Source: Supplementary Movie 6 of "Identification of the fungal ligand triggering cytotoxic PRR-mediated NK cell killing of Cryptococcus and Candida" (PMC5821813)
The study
The authors use YT cells, a human NK cell line, and polystyrene beads coated with β-1,3-glucan, a fungal cell-wall polysaccharide. They test how the cells respond to the sugar, and whether the surface receptor NKp30 and Src family kinases play a part, using a blocking antibody against NKp30 (1C01) and the inhibitor dasatinib.

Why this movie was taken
It is the control for the 1C01 antibody. The YT cells were treated for 30 min with non-specific isotype IgG before β-1,3-glucan beads were added. Lysotracker Red marks the acidic granules (shown orange) over a transmitted-light image. The text says the cells also carry MAP4-GFP, a microtubule label; it is not stated whether it is displayed. Single small panel on a black background. One frame every 15 s, about 1 h 20 min in all, no clock. Scale bar 30 µm.

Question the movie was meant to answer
Where are the labelled granules in a control-IgG-treated cell relative to a β-1,3-glucan bead, and does their distribution change over time?

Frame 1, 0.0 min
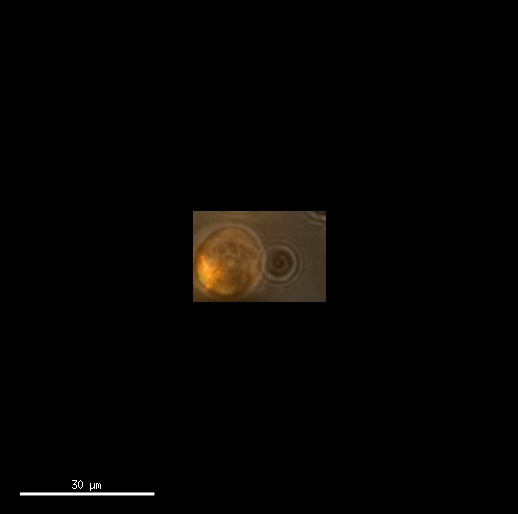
The YT cell is an NK-lineage killer that stores perforin and granzymes in acidic secretory lysosomes, which Lysotracker marks along with other acidic compartments. In NK cells generally, an activating receptor that binds its target signals through Src family kinases; dynein then gathers the granules along microtubules to the microtubule-organizing centre (MTOC), and the MTOC moves to the contact, so that secretion is aimed at the target. Killing of the fungus Cryptococcus also needs Src kinases and MTOC polarization, but whether dynein gathers the granules there was still unknown [PMC5225108]. Here the target is a bead carrying only β-1,3-glucan, so any response should come from recognition of the sugar rather than of a whole fungus. Because the isotype IgG should leave NKp30 free, this cell shows what the unblocked pathway can do, the reference for 1C01.

At the start, the cell, round and about 15 µm across, lies next to a bead, but its granules are not polarized toward it. The bead is out of focus: its rings reach the cell, but the bead itself is only about 4 µm wide, so firm contact is doubtful. Lysotracker is strongest in a cluster of puncta against the far side of the cell, with one or two puncta farther in and only weak, diffuse signal near the bead. A second, greener signal lies in the same cluster and could be MAP4-GFP; if so, a microtubule-rich region, probably around the MTOC, lies there too, though no microtubules can be made out.

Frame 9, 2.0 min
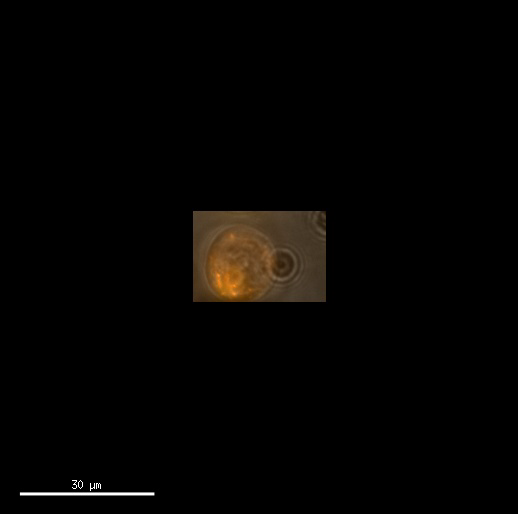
The NK cell closes on the bead and turns slightly, carrying its granule cluster part of the way round; this is not yet polarization. The cell's centre comes about 2 µm nearer the bead, which barely shifts, so a first real contact is probably made now. By the end the leading edge overlaps the bead's outline, but that need not mean membrane spreading: a 4 µm bead on the floor would sit under the curve of a 15 µm round cell, and defocus enlarges its rings. Actin-driven adhesion could produce the approach, as could drift of a loose cell.

Over two minutes, mostly in the first, the Lysotracker-rich cluster swings about 25° from the rear of the cell toward its flank and loosens into separate puncta. The unlabelled texture in the rest of the cell turns by about the same angle, so the cell seems to roll as a whole, and transport along microtubules is not needed to explain the swing. A few puncta are now scattered elsewhere, including at the opposite flank, with faint signal near the contact; a focus change may alter which ones are visible. Most granules remain away from the bead, without convergence at the contact.

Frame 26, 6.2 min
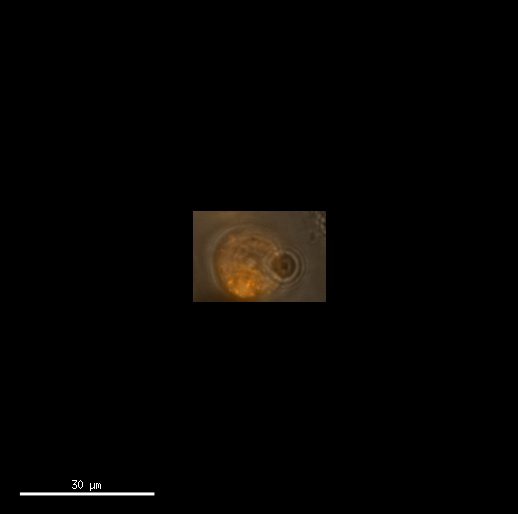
The NK cell keeps its hold on the bead while its lytic-granule cluster creeps around the flank, so reorientation may be starting but polarization is still incomplete. The Lysotracker-rich patch stays together and ends roughly 2-3 µm nearer the bead's centre. The cell body accounts for about 1.5 µm of this, so only part of the gain is movement within the cell. Until 5 min the rest of the cell's texture hardly turns while the patch swings about 20°, so here the granules seem to shift inside the cell rather than roll with it. Slow swinging of the MTOC, carrying dynein-gathered granules with it, would fit.

Within the patch, individual puncta rearrange between frames, and one bright punctum appears farther inside at 3.5 min without persisting there, as expected for motile granules or ones crossing the focal plane. Occasional small puncta at the contact edge are too few to count as delivery.

The cell and bead overlap more by the end, which suggests sustained contact. It does not show spreading or wrapping, because a small bead tucked under the round cell's edge would overlap it in projection anyway.

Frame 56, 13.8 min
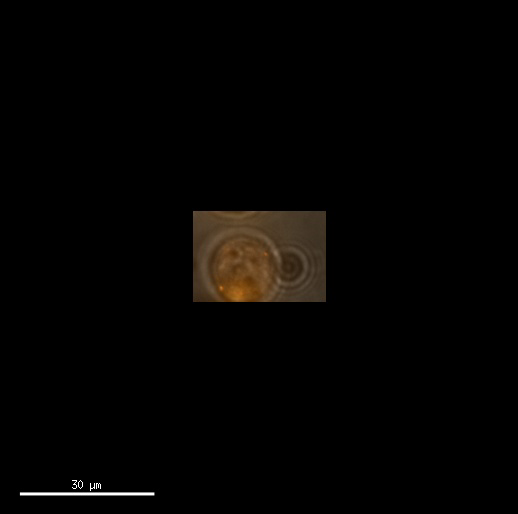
The NK cell backs off the bead without having polarized: its lytic-granule pool remains on the flank, and the earlier approach is not sustained. The cell stays against the bead until about 11.5 min. Between about 12 and 13 min its body moves roughly 3 µm away, leaving a gap of perhaps 1-2 µm at 13.5 min, when the bead is nearly in focus. Contact is therefore weakened or lost, although a thin tether could remain. Retraction of the cell's edge or passive drift could cause this.

Between 7.5 and 8.8 min some Lysotracker puncta lie closer to the cell centre, but by 10 min the pool is concentrated at the flank again. This may be back-and-forth granule motility, perhaps around an MTOC that has not docked at the contact, but the focal plane shifts at 8.8 min too.

By 13.8 min one small punctum sits near the bead-facing edge and a brighter one on the side away from the bead, so there is no net delivery. Most puncta have blurred as focus shifted, so that dimming is not evidence of degranulation; the flank is also partly cropped. The sugar signal may still be too weak, or contact too brief, to capture the MTOC.

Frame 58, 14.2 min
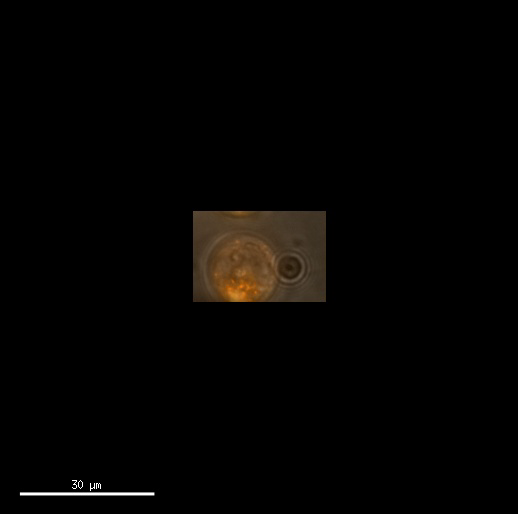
The NK cell still has its main granule pool on the flank rather than at the bead, and it has not been secreted. Lysotracker signal nearly vanishes at 14.0 min, then returns 15 s later as a dense group of distinct puncta. The neighbouring cell's signal also drops and recovers, while the cell's outline and texture stay about as sharp as before, so the Lysotracker exposure was probably missed in that one frame; granules did not empty and refill. What remains in the gap is a faint patch of a different tint at the same flank. It cannot be Lysotracker and may be MAP4-GFP, which would place a microtubule-rich region, probably around the MTOC, within the granule pool.

The sharper view shows the pool spreading from the flank toward the cell centre, with weaker puncta scattered around the cortex, including a few toward the bead. That fits granules loosely gathered around an undocked MTOC. The two isolated puncta at 13.8 min therefore poorly represented the whole population.

Cell and bead meet at most at a narrow edge, and perhaps stand about 1 µm apart. Granule polarization is still not evident.

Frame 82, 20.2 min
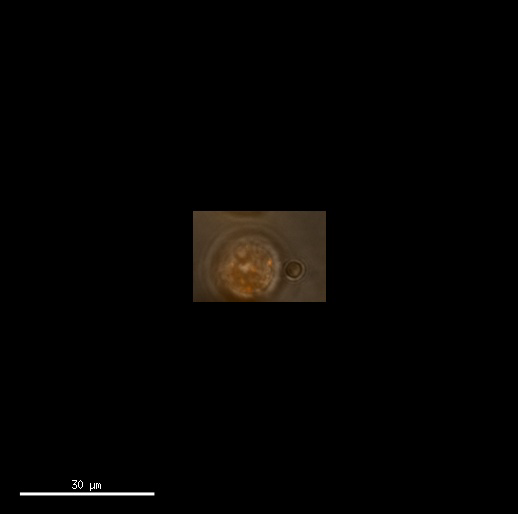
The NK cell keeps its granule pool on the flank for almost six more minutes and shows no sustained move toward the bead. Until 18.2 min the Lysotracker puncta shuffle locally with no net advance. By 19.2 min one bright punctum and weaker signal lie nearer the cell centre and the flank cluster looks looser, but at 20.0 min most signal is still at the flank. At 20.2 min a bright punctum sits about 3 µm from the bead's surface, just inside the bead-facing cortex, while others remain central and on the flank.

Single granules moving along microtubules could produce the changes at 19.2 min. The pattern at 20.2 min appears within 15 s, together with a sharp change of focal plane, so it most likely shows a different slice of the granule population. The weaker flank signal therefore does not show secretion.

That frame brings the bead into focus and shows a real gap of about 1-2 µm between it and the cell. The cell is thus beside the bead rather than firmly on it, unless a thin tether or a contact in another plane joins them. Without firm contact there is little reason to expect the MTOC to be drawn to this side.

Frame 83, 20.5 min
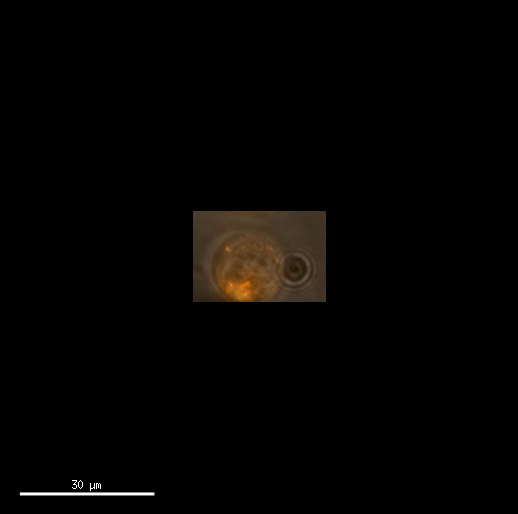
The NK cell still keeps most of its lytic granules on the flank, so the bead-side signal seen at 20.2 min was not a lasting move. Within 15 s the Lysotracker-rich pool reappears as a dense patch at the flank, partly cropped, while the bright punctum inside the bead-facing cortex is no longer in place. A fainter punctum lies about 3 µm along that cortex, and another sits on the side away from the bead; either could be a granule that moved or a different one.

Single granules can travel micrometres along microtubules in 15 s, but return of the whole pool that fast is unlikely. The bead's outline changes in the same step, so a focal shift is the better explanation.

The narrow gap seems to close mostly because the bead's defocused rings widen again; the centres are still too far apart for firm contact. The MTOC, if it lies within the pool, has probably not docked at the bead.

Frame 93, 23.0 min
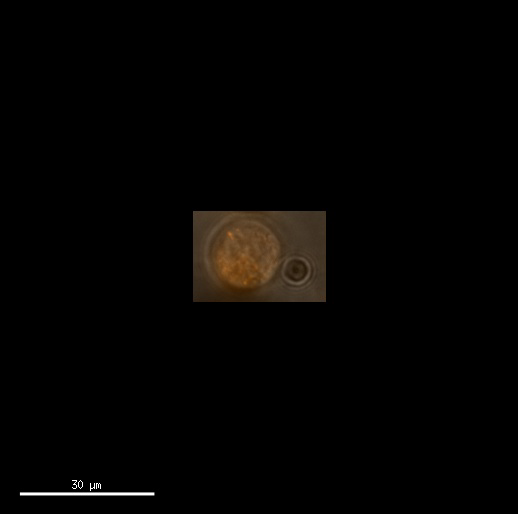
The NK cell slides past the bead without polarizing its granules. Its body shifts about 2 µm sideways by 22.5 min, while the bead stays nearly still. By 23.0 min about 2 µm separates the two, so adhesion is weak or absent, though a thin tether or out-of-plane contact could remain. Cortical actomyosin could drive the shift, but passive drift could too.

The Lysotracker-rich pool travels with the cell, and a bright punctum on the side away from the bead keeps nearly its place in the cell, turning by only about 10° together with the cell's texture. The movement is therefore mainly translation with slight rolling. The bead now lies closer to the granule-bearing flank because the cell moved, rather than because granules were delivered to the contact.

The pool also becomes dimmer and more diffuse, reaching the cell centre. Some granules may have dispersed, but the focus changes too, so this does not show secretion or MTOC docking.

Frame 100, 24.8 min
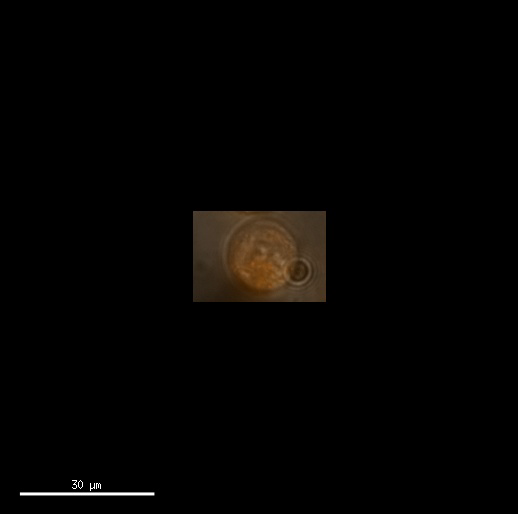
The NK cell re-engages the bead, and its granule pool comes about 5 µm closer, roughly half through movement of the whole cell and half through a shift of the pool around the cell. The cell body advances about 3 µm, mostly between 23.0 and 24.0 min, while the bead shifts less than 1 µm. Contact is probably restored by about 24 min. Actin-driven protrusion or retraction of an unseen tether could pull the cell back, though drift remains possible. Bead and cell overlap by 24.8 min, but a small bead tucked under the cell's edge would look the same.

The Lysotracker-rich pool is still on the flank, but the flank now borders the bead-facing half: about four fifths of the pool signal lies in that half at 24.8 min, against about a third at 22.5 min. Part of this comes from the bead's changed bearing as the cell slid and part from slight rolling; early MTOC swing could supply the rest. The bright punctum on the side away from the bead is lost from view, probably having moved or left focus. Faint signal reaches the contact edge at 24.8 min, but one frame does not establish granule delivery.

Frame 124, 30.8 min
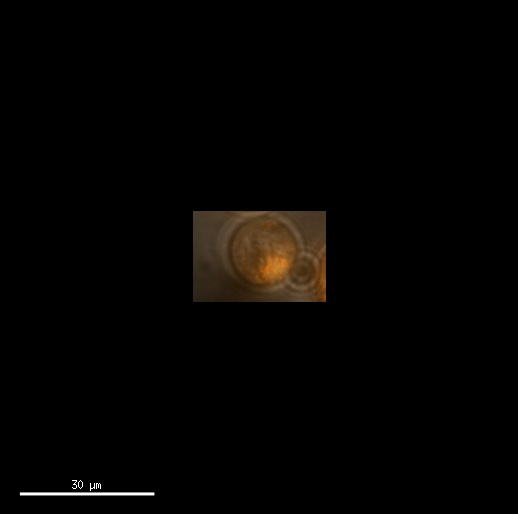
The NK cell now brings its granules to the bead-facing side, the clearest move toward polarization so far, and it does so largely by turning as a whole. Lysotracker signal is diffuse until 26.8 min. By 27.8 min puncta sharpen along the flank, at 28.8-29.8 min they extend inward and toward the bead, and by 30.8 min they form one dense patch reaching close to the contact. Within the cell's outline the patch shifts about 2-3 µm, while the cell barely translates.

Between 27 and 31 min the patch swings about 30° toward the bead. The unlabelled texture on the opposite side of the cell turns by at least as much, and an isolated punctum on the far side slides about 3 µm along the cortex in the same rotational sense at 27.8-29.8 min. Rotation of the cell body therefore explains the swing better than an MTOC moving through a still cell. Pull at the bead contact could turn the cell so that its granules face the target, but passive rolling would look the same.

The pool also becomes more compact, which would fit dynein-driven convergence, although focus changes too; the brightening does not show new acidification. A neighbouring labelled cell now approaches the bead's other side. Persistence of the patch will decide whether the MTOC has docked.

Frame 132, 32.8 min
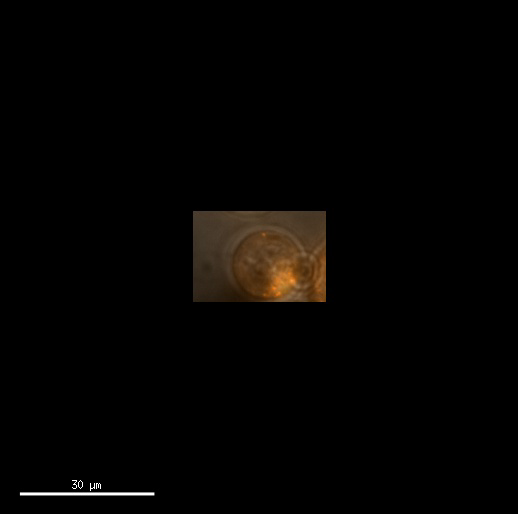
The NK cell keeps its lytic granules massed on the bead-facing side, so the gathering seen at 30.8 min has persisted for two minutes, but polarization remains partial. The Lysotracker-rich patch still extends from the contact around to the flank instead of centring on the bead. From 31.8 min individual puncta resolve near the contact, and by 32.8 min a bright one lies about 1 µm from the bead's edge. The patch persists while the cell slides about 3 µm along the bead, which favours a maintained granule cluster over a passing focal effect.

Within the cell, the patch shifts only about 1 µm toward the bead side, and sliding partly offsets this by changing the contact's position. The MTOC may therefore be near the contact without having docked. A faint, differently tinted area within the patch could be MAP4-GFP around it, but may be a display artefact.

An isolated cortical punctum well away from the bead shows that convergence is incomplete. Bead and cell meet more closely, while the neighbouring cell now abuts the bead's other side and may push it.

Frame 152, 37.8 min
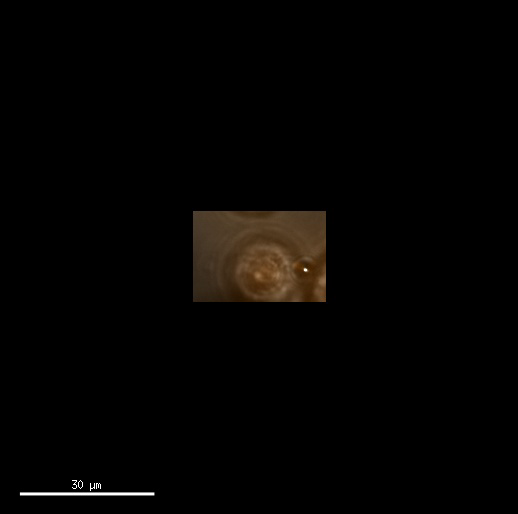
The NK cell holds its lytic granules on the bead-facing side through 37.0 min, more than six minutes after they first gathered there. Their distribution is stably biased toward the bead's half of the cell, though still incompletely polarized. The Lysotracker-rich patch stays nearly fixed inside the cell, and the rest of the cell's texture turns no more than the patch does. The cell itself slides about 2 µm along the bead and carries the patch farther past the bead's level, so by 36-37 min the granules point about 40° to one side of it. A cluster held in place within the cell, perhaps by a stable MTOC, fits this better than an MTOC being drawn onto the contact. At 37.0 min puncta still trail along the flank and faint ones remain on the distant cortex, so docking is not established; cropping hides part of the flank.

The cell also backs about 2 µm away from the bead by 35.2 min, which probably opens the contact, then partly returns by 37.0 min, with the patch following. The neighbouring cell overlaps the bead in between, so it could be pushing either of them. The patch's disappearance at 37.8 min accompanies an abrupt focus change in both cells and the bead, so it is not evidence of degranulation.

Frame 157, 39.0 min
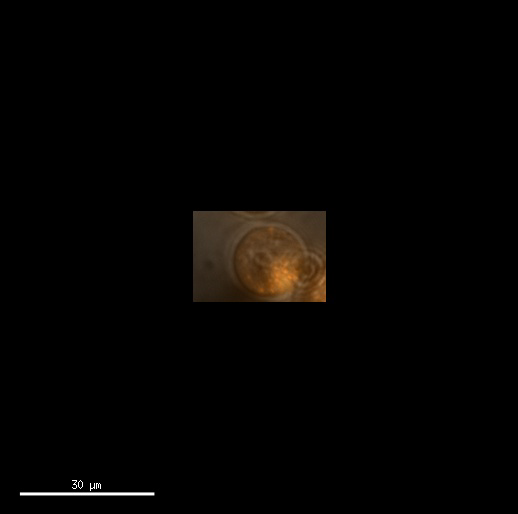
The NK cell still has its lytic granules and now carries the pool closer to the bead. The Lysotracker-rich patch reappears at 38.0 min, blurs again at 38.2 min and is back at 38.5 min, confirming that the loss at 37.8 min was focus rather than secretion. The bead-side bias has therefore lasted about eight minutes.

From 38.0 to 39.0 min, the cell moves roughly 2 µm both along and toward the nearly still bead, overlapping its outline. The patch comes closer to the bead's level, with puncta reaching within about 1 µm of the contact. Most of this approach is whole-cell movement; perhaps 1 µm is displacement within the cell, compatible with slow MTOC swing or slight rolling.

With nearly the whole cell in view, the pool clearly occupies the bead-facing quadrant, though still off-centre. Puncta trailing along the flank, and one persisting on the opposite flank's cortex, show that convergence is incomplete; MTOC docking remains unproven.

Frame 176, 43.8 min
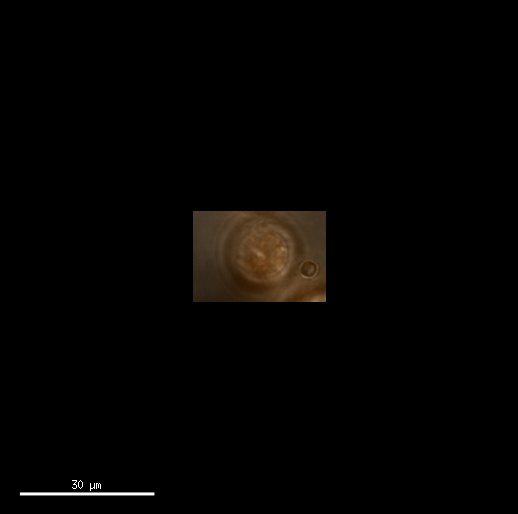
The NK cell now brings its lytic granules round to face the bead, the best alignment so far, but it loosens its contact while doing so. At 39.0 min the Lysotracker-rich patch lay off-centre toward the flank. By 40.5 min a bright punctum sits about 2 µm from the bead's edge, and at 41.5-43.0 min the signal forms a broad band behind the bead-facing cortex. The share of pool signal in the bead-facing quadrant rises from about 60% to 90%, and the pool shifts roughly 2 µm within the cell.

About half of this turn is shared by the rest of the cell's texture, so the cell rolls in the same direction. The remainder comes partly from the cell sliding along the bead and perhaps from an MTOC swinging toward the contact with dynein-held granules. The band is still broad, with no tight cluster at the contact, so docking remains unproven.

From 42.5 min the cell backs off, and by 43.8 min, when the bead is in focus, a gap of about 2 µm separates them. The same spacing is present in the frames just before, so the separation is probably real, though a thin tether may remain. The signal weakens at 43.8 min as the focal plane changes sharply, so secretion cannot be inferred.

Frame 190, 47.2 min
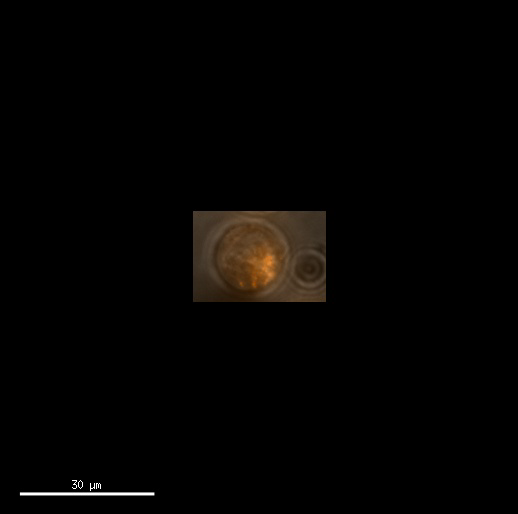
The NK cell keeps its lytic granules biased toward the bead even as it withdraws from it. Lysotracker puncta return behind the bead-facing cortex by 44.2 min, so the loss at 43.8 min was focus, not secretion. The bias has now recurred for about 16 minutes.

The cell backs about 2 µm farther from the nearly still bead, and the pool travels with it. By 47.2 min cell and bead are probably 3-4 µm apart, too far for direct contact in this view. Actomyosin retraction or drift could separate them; a thin tether may remain. The neighbouring cell also withdraws. That the granules keep facing the bead suggests that their position is remembered for some minutes without close contact, or simply that nothing has yet moved them.

From 45.0 min the pool extends inward and toward the adjacent flank, where separate puncta line the cortex. An MTOC near the bead-facing side without stable docking could leave granules spread like this, though focus may alter which ones are seen.

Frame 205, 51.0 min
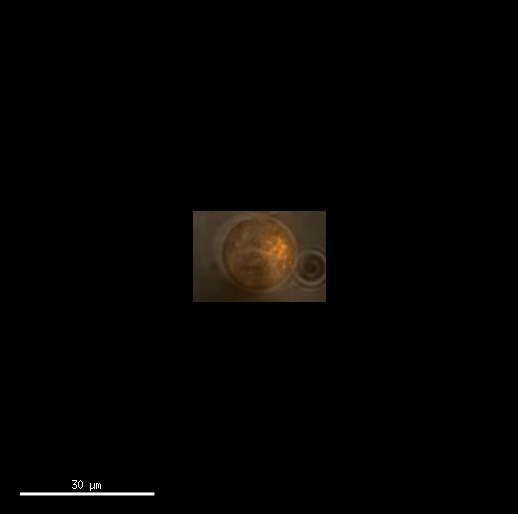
The NK cell swings its granule pool across its bead-facing side, the largest repositioning for several minutes, and mainly by turning its whole body. At 48.0 min Lysotracker puncta still extend along the adjacent flank. By 49.8 min that flank is largely cleared and the brightest cluster is level with the bead or just past it, and by 51.0 min it lies beyond, with smaller puncta trailing back along the cortex nearest the bead. The shift is about 3 µm relative to the cell's outline.

Between 49.2 and 51.0 min the unlabelled texture on the other side of the cell turns about 20°, nearly as far as the pool, so rolling explains most of this swing and an MTOC moving inside the cell is not required. Nor does passing the bead show weak capture. When the bead comes into focus at 49.0 min it stands about 3-4 µm clear of the cell, so there is no close contact at which an MTOC could dock. A loosely attached or free cell would be able to turn like this.

The cell moves 1-2 µm back toward the nearly still bead, mostly after 50.5 min, so the gap narrows but probably does not close.

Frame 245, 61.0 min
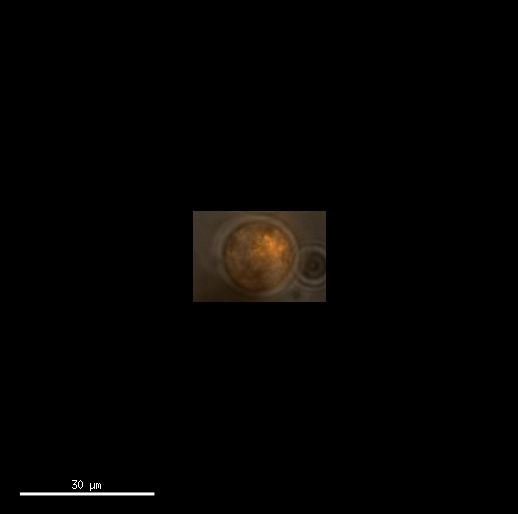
The NK cell keeps its granules in the bead's half of the cell but apart from the bead, and rocks back and forth without making firm contact. The gap stays roughly 2-4 µm throughout, although the cell edges 1-2 µm toward the nearly still bead by 56.0 min. The Lysotracker-rich pool stays past the bead's level, farthest at about 55 min, when it points about 65° to one side.

By 57.8 min the pool lies nearly opposite the bead, with distinct puncta about 1 µm inside the cortex. Much of this alignment comes from the cell sliding about 2 µm along the bead; another 1-2 µm is displacement within the cell's outline. By 59.2 min the pool has moved back past the bead and inward, and at 61.0 min it remains there, broader, while the cell has withdrawn about 1 µm.

The rest of the cell's texture turns the same way in both swings, by about half as much as the pool. Rocking of the whole cell is therefore a large part of the movement, and an MTOC shifting near this side could supply the remainder. Puncta on the opposite cortex at 59.2-61.0 min show incomplete convergence. The persistently bright pool argues against wholesale secretion, but loss of single granules would be missed.

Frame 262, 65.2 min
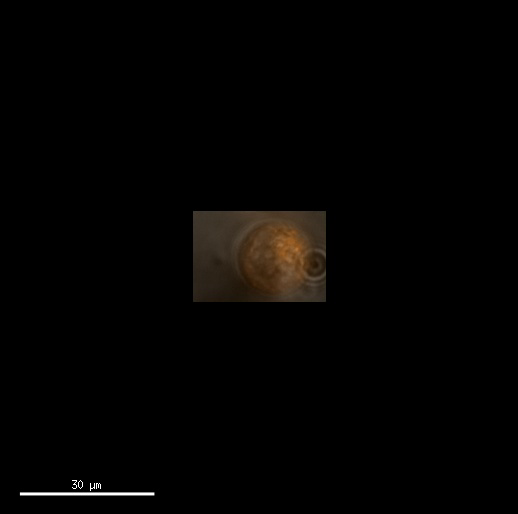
The NK cell pushes back onto the bead, and its granules end closer to the contact mainly because the whole cell carries them there. The cell holds its place until about 62.5 min, then advances steadily, roughly 3 µm by 65.2 min, while the bead shifts less than 1 µm. The withdrawal at 61.0 min has therefore reversed. Actin-driven adhesion or pull on an unseen tether would explain this better than the bead drifting in, though drift of the cell remains possible.

The main Lysotracker-rich pool stays beside the bead's level, moving only about 1 µm bead-ward within the cell. A bright punctum sits at the cortex facing the bead at 61.8 and 62.5 min, and from 63.8 min fainter ones line that cortex, reaching the contact edge by 65.2 min. Some granules may be travelling there ahead of the pool, but cell and bead overlap in projection and focus changes too. The persistent off-centre pool suggests that the MTOC has not docked, and there is no sign of bulk secretion.

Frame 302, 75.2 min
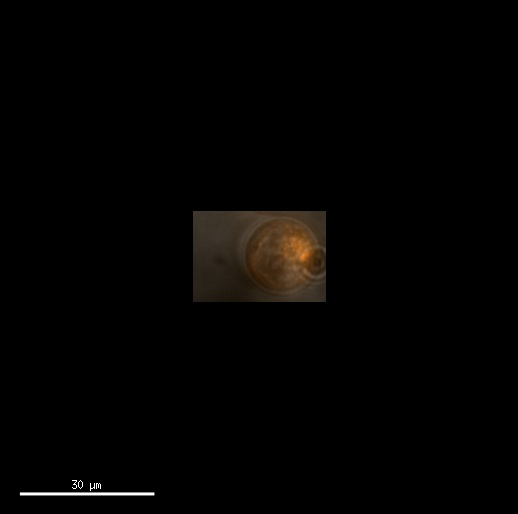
The NK cell settles onto the bead and now brings its lytic granules right up to it, the closest polarization so far. The Lysotracker-rich pool moves from beside the bead's level at 65.2 min to directly opposite it by 70.2 min, when its centre is only about 2 µm from the bead's. The cell advances about 2 µm onto the nearly still bead, so that the bead probably lies partly under its edge, and the pool also swings roughly 2 µm within the cell's outline.

The texture of the rest of the cell turns about two thirds as far as the pool between 65 and 70 min, so the cell rotates to face the bead as the contact tightens. Traction at the contact could turn it, or microtubules pulling the MTOC and cell body together; passive rolling is possible too.

The cell then slides 1-2 µm along the bead and backs off slightly by 73.5 min, when the pool loosens. Granules nonetheless stay near the contact, and by 75.2 min a bright compact cluster abuts the bead's edge while the rest trails inward and toward the flank. Holding position through this movement fits an MTOC captured, at least loosely, near the contact, but overlap in projection keeps this uncertain.

Puncta on the opposite cortex at 70.2-72.0 min show incomplete convergence, and the bright pool gives no sign of bulk secretion.

